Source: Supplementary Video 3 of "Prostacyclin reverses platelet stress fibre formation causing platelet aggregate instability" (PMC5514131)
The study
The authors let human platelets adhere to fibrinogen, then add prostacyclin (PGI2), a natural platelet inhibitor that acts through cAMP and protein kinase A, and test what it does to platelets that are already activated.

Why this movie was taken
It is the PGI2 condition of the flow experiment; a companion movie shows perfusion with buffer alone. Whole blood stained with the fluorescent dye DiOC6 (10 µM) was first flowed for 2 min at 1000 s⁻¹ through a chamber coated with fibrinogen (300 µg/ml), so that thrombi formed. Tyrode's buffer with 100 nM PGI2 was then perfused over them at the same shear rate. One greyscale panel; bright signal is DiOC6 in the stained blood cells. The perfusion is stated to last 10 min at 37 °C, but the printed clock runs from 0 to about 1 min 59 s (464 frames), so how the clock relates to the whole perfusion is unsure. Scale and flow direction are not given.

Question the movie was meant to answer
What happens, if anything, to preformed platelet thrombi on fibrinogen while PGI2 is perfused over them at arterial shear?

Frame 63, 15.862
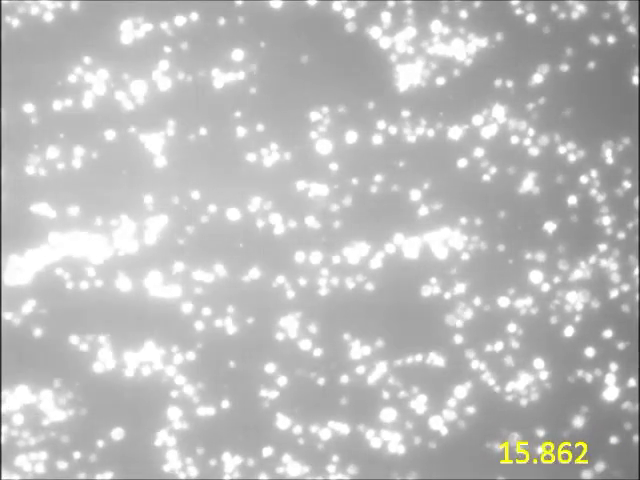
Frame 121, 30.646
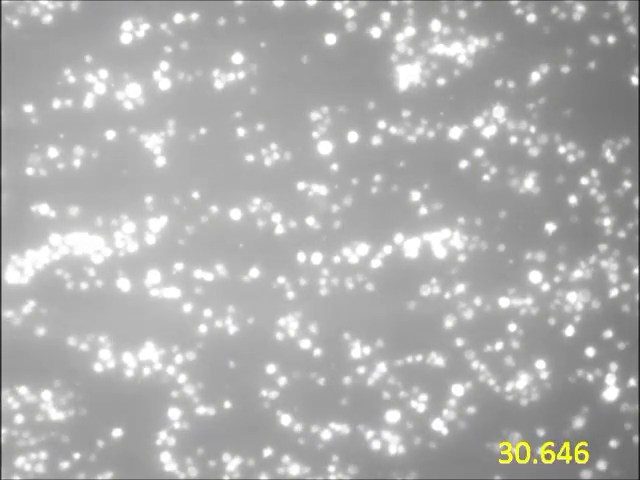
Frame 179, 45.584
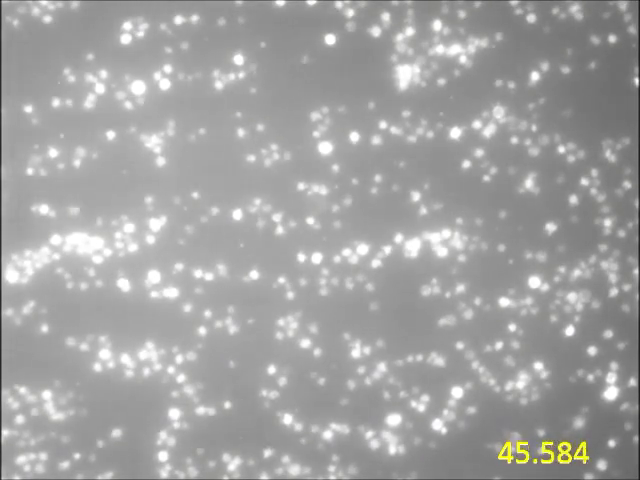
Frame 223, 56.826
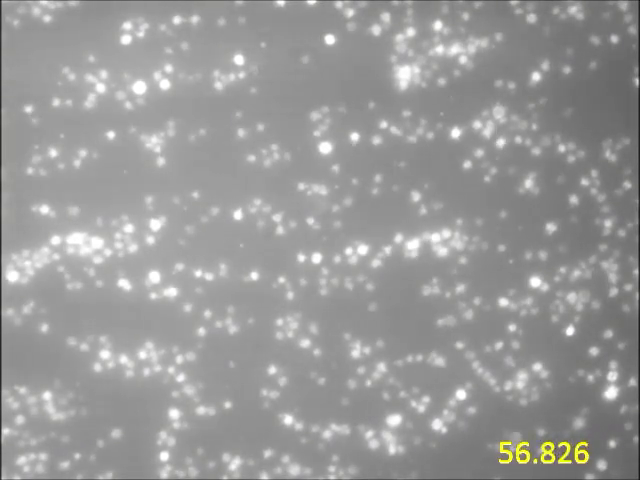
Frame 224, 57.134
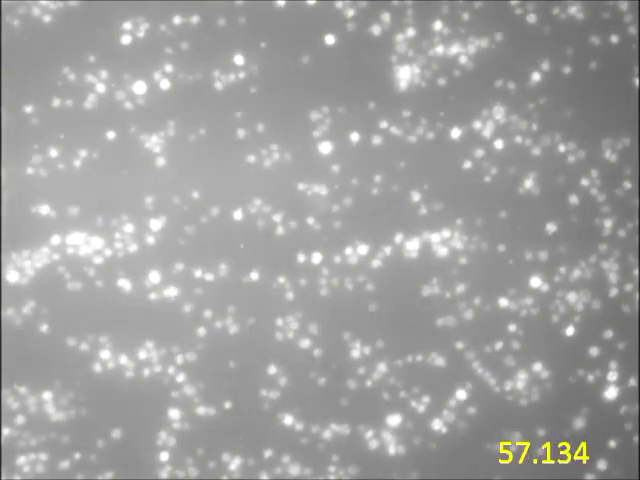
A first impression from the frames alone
Several newcomers hold for a similar 3 to 4 seconds and then let go. Frames and notes: brief arrivals last about 16.3–19.7 s, 19.2–23 s, 56.5–59.5 s and 1:19.8–1:23, with one longer hold at 32.6–40 s. Similar dwell times in different places and on different partners suggest that one step limits whether a tether matures into firm adhesion. Inference: if these are platelets, PKA may leave a first low-affinity αIIbβ3 attachment intact and block the strengthening that follows. The sample is small, selected by eye, and may include leukocytes.

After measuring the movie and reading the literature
Brief cell stops; a shared timing is unproven
During prostacyclin perfusion five arriving cells held for about 3 to 7.5 seconds and washed away, but many others left in under a second, at least three newcomers stayed, and cells also let go without the drug, so a drug-controlled holding step is not shown, although the bunching of four holds near 3 to 4 seconds is not fully explained.

What cannot be tested comes first. The claim needs matched dwell times in buffer, replicates and labelled cells. The one buffer movie gives four clean arrivals, two released and two kept, so no drug effect can be judged, and nothing in the movie reads PKA or integrin.

The arrivals are real. All five named holds appear as sharp on/off steps of cell-sized bodies: 2.8, 3.1, 3.3, 3.9 and about 7.5 s. The detector recovered every bright synthetic spot and the field does not drift. Two of the five are not single holds: the 1:19.8 visitor makes three successive stops and the long one shifts around its partner.

A full count changes the picture. I found 14 more transients lasting 0.8 s or less, eight of them in one frame and possibly just passing. So 4 of 19 lie at 2.8-3.9 s. At least three newcomers settle and are still visible at frame 450.

Several measurements go against dismissing the bunching. Among holds over 0.9 s, 4 of 5 fall in 2.7-4.5 s, tighter than simple nulls predict (P=0.04 and 0.014). No curated stay lies between 0.8 and 2.8 s (P=0.0007-0.002). In the thrombus-formation movie, without PGI2, only 1 of 12 hand-judged releases falls in that window (P=0.010), and the automatic filter agrees (2/4 versus 1/39, P=0.019). These tests were chosen after seeing an eye-selected set. They weaken when the moving cells are split by stop (3 of 6, P=0.083) or two ambiguous 2.3 and 2.6 s events are added (4 of 7). The formation movie also differs in traffic, red cells and crowding, which can shorten visible holds. I therefore cannot exclude a longer-holding class, and cannot establish one.

The mechanism fares worse. Cells on fibrinogen without PGI2 also stop and let go, mostly after 1-2 s and once after 3.5 s, while newcomers under PGI2 can stay. Failure to mature is thus neither peculiar to PGI2 nor universal under it.

Best reading, about 70%: residual blood cells, platelets or leukocytes, held by few bonds for variable times and removed by shear. Identity and cause are inferred.

The paper plots only end-point coverage for flow (Figure 1); Supplementary Figure S3 shows static platelet numbers unaffected, and transient binding is mentioned only as background. The nearest opened paper, PMC4990172, scores platelet attachment stability under flow on podoplanin; reversible αIIbβ3 activation and its reversal by iloprost are reviewed in PMC9604507. Only the unproven bunching of four holds would be new.

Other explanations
1) PGI2/PKA leaves a first αIIbβ3 attachment and blocks strengthening (about 6%). For: 5 holds end within 7.5 s; holds over 0.9 s differ from Video 1 (P=0.004-0.010). Against: cells without PGI2 also release, mostly sooner; 3 or more stay under PGI2; buffer is uninformative; Video 1 differs in far more than PGI2 (whole blood, red cells, traffic, crowding). No PKA or integrin measure.
2) A real 3-4 s class not due to PGI2, e.g. one cell type or buffer-flow condition (about 15%). For: 4 of 5 holds over 0.9 s, empty 0.8-2.8 s gap. Against: 3 of 6 when moving cells are split, 4 of 7 with ambiguous events, post hoc selection.
3) Leukocytes contribute (about 35%, compatible with the best explanation or rival 2). For: stayers and some visitors look large and bright. Against: saturation inflates size; no label.
4) Imaging artefact (about 1%). Against: isolated cell-sized bodies with sharp on/off.

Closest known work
Nearest, PMC4990172 (opened at passages): individual platelet attachments and detachments under flow, stability = adhesion >=10 s, reduced by Src/Syk inhibitors. Same: brief arrest and release, signalling affecting stability. Differs: podoplanin/lymphatic cells, no PGI2, low shear (50 s-1 stated). PMC9604507 (opened at passages): review of reversible αIIbβ3 activation, transiently adhered shell platelets, iloprost reversing integrin activation; no newcomer dwell times in passages read. PMC5636895 (opened at passages): lower- and higher-affinity αIIbβ3-fibrin(ogen) states in an optical trap; not whole-cell dwell or PKA. PMC5514131: source paper (opened). Not opened: PMC5021522 (platelet translocation on VWF), PMC10443630 (leukocytes on thrombi). Left as new: only the unproven bunching of 4 holds at 2.8-3.9 s; I did not find that in print.

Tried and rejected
Temporal top-hat tracking: bleaching and the frame-15 jump made thousands of false transients; replaced by rank-step detection. Pooled Video 1 histogram (873 resolved): crowding, rolling and an every-third-frame event pattern contaminate it. Strict Video 1 filter (1 of 39 in window): reported as contrary evidence, but it misses the obvious 3.5 s hold at (363,270). A check: false pairings (330,287) and (457,142) dropped; its list was judged by eye, not blind. Buffer movie: 13 near-duplicate frames at f75-484; none falls inside the two buffer releases. The numeric stayer traces in a check for buffer and (134,84) include neighbours or already-arrived cells, so persistence rests on the picture strip, not those numbers. My first submission called the spread broad without these contrary tests; corrected here.

